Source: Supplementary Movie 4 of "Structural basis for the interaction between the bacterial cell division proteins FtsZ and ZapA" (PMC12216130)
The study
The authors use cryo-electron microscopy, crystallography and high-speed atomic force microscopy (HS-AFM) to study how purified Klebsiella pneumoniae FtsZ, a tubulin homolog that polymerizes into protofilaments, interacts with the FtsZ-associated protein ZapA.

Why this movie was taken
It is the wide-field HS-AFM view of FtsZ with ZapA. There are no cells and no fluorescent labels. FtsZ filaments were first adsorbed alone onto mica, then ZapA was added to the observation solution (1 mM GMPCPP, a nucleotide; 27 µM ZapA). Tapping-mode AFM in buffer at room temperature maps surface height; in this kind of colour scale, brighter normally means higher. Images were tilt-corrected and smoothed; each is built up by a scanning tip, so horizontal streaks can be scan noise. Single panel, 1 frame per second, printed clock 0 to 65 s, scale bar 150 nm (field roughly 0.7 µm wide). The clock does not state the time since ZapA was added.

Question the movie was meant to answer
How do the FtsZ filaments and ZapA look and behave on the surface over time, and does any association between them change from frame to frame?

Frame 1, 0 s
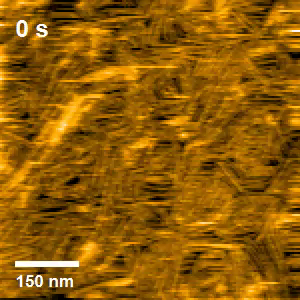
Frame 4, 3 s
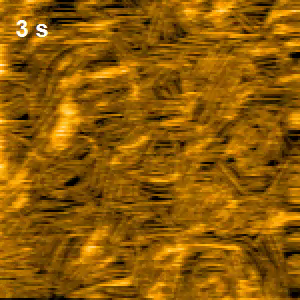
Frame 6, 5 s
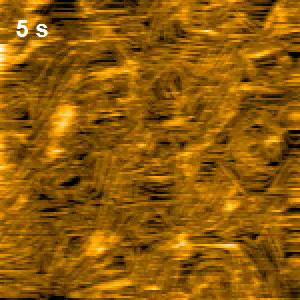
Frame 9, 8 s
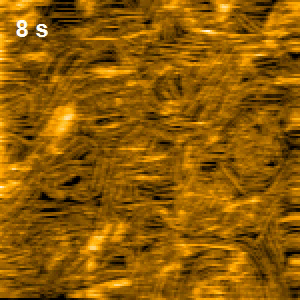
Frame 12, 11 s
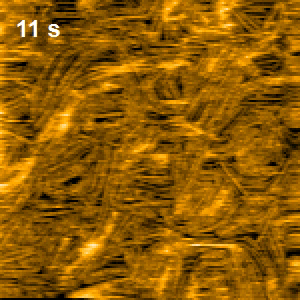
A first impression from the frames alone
One curved FtsZ path is repeatedly occupied, and its raised body shifts about 100 nm along it and back. Seen: the highest and longest raised assembly stays on this path from 0 to about 51 s. Its main body lies farther up the path by 24-32 s than at 5-16 s, then moves back down by 42-50 s. The path empties near 52 s and is partly refilled at 53-65 s. Over the same period, most patches elsewhere last only a few seconds. The filaments beneath stay in place. Inference: these filaments may have spacing, polarity or height that favours ZapA bridging, so local gain at one end and loss at the other moves the occupied zone. Alternatively, a loose FtsZ-ZapA bundle diffuses one-dimensionally along a groove. This reversible movement on a fixed lattice is the most unusual behaviour in the movie and differs from simple on/off decoration.

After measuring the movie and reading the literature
A raised protein patch creeps along, then back
In one movie, one of three raised stretches on a favoured curved bundle of bacterial FtsZ filaments appears to creep about 90 nm along it and about 75 nm back, usually filling in front before emptying behind; it happened once, and why is untested.

The tests that would decide the mechanism cannot be run here: single ZapA molecules are not resolved, the scan axis was not rotated, and there is one event in one movie. Two measurements also weaken the claim. Summed signal in the moving zone stays roughly steady during both legs (variation 13-14%), so loss of material does not rule out sliding; and the centroid of the whole zone, independent of peak tracking, gives a there-and-back of only 51 nm, with p=0.038 against surrogates.

What is firm is the favoured path. One curved path in the upper left covers about 5% of the area but holds 30% of raised pixel-frames; 0 of 400 random copies match it. Patches elsewhere last a median of 4 s, with a few of 20-26 s.

The first reader described one body moving on this path. The registered kymograph shows three zones, and 1 of 3 moves. The lower and upper zones stay put while present; the lower one is often the larger. The middle peak goes from about 203 nm along the path at 16 s to 296 nm at 31 s and 218 nm at 48 s, then almost disappears; a fresh patch later creeps the same way. Before 16 s it is not one track, because the body fragments at 14-15 s. Drift is under about 10 nm and shared with the rest of the field. Slant this strong in both directions occurred in 0 of 1000 surrogates and 0 of 234 other lines, but the return alone has p=0.067 and the path was chosen after viewing.

How it moves leans towards exchange. The front passes its midpoint before the rear in 8 of 9 measurement settings up and 8 of 9 back, with one tie each; the body lengthens from 72 to 126 nm, then shortens to 66 nm; and pieces stay behind on the return. These are repeated measurements of one event. I put exchange at about 50%, sliding 25%, chance sequential filling 18%. That the material is ZapA is inferred; the ZapA-binding mutant movie lacks such bodies.

The paper already reports contiguous, transient, cooperative ZapA stretches, which explains persistent occupancy in kind. It does not report a stretch shifting, though it speculates about filament sliding after ZapA leaves. A crude simulation with its dwell times rarely gives a lasting or returning patch, but its rates come from another condition. Cofilin clusters on actin are the nearest other case.

Verdict: path preference confirmed; shift supported for 1 of 3 zones, once; 0 of 5 other movies show it, none a fair repeat; cause untested.

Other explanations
1. A loose FtsZ-ZapA bundle sliding in one dimension, about 25%. For: window signal steady (CV 0.13-0.14); compact about 60 nm body at 27-35 s; smooth travel. Edge positions correlate 0.84-0.95, but tracking one peak forces part of this. Against: lengthening then shortening, front-before-rear order, pieces left behind.
2. Neighbouring sites or adjacent filament sets filling in chance sequence, about 18%. For: one event, chosen afterwards, breaks at 14-15 and 52-53 s, about 20 nm lateral change, whole-window p only 0.038, return slant p=0.067. Against: joint slant null 0 of 1000 and 0 of 234.
3. Filaments beneath lifting or rearranging, about 5%. For: Movie 3 shows FtsZ-only filaments rearranging. Against: registered lattice stays.
4. Drift, scan or tip dragging, under 2%: fixed outer zones, reversal under unchanged scanning. Tip-assisted unbinding not excluded.
5. Display scaling, under 1%: negligible saturation.

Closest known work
Nearest: PMC12216130 (source, opened). Same system; cooperative, contiguous, transient ZapA stretches on double filaments. Left as new: one there-and-back shift of one such stretch on a fixed lattice, seen once.
PMC4337605 (opened, passages): HS-AFM of cofilin clusters on actin; cooperative clusters growing one way. Same kind of boundary-driven change; different protein, no shift-and-return in the passages read.
PMC6917738 (opened, passages): ZapA binds FtsZ transiently and acts switch-like; micrometre-scale treadmilling networks.
PMC7914567 (opened, passages): HS-AFM of S. aureus FtsZ without ZapA.
PMC12754632, PMC8371321, PMC7721900: search openings only, not opened. Six searches found no migrating ZapA zone.

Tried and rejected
Drift (rejected). A single moving assembly (rejected). Random occupancy (rejected). Loss of volume as proof against sliding (withdrawn after). Edge-position correlation as proof of sliding (not used: tracking bias). Lattice-gas simulation as a verdict on exchange (not used: wrong condition, no favoured sites). Single-ZapA tracking not possible at this field size.

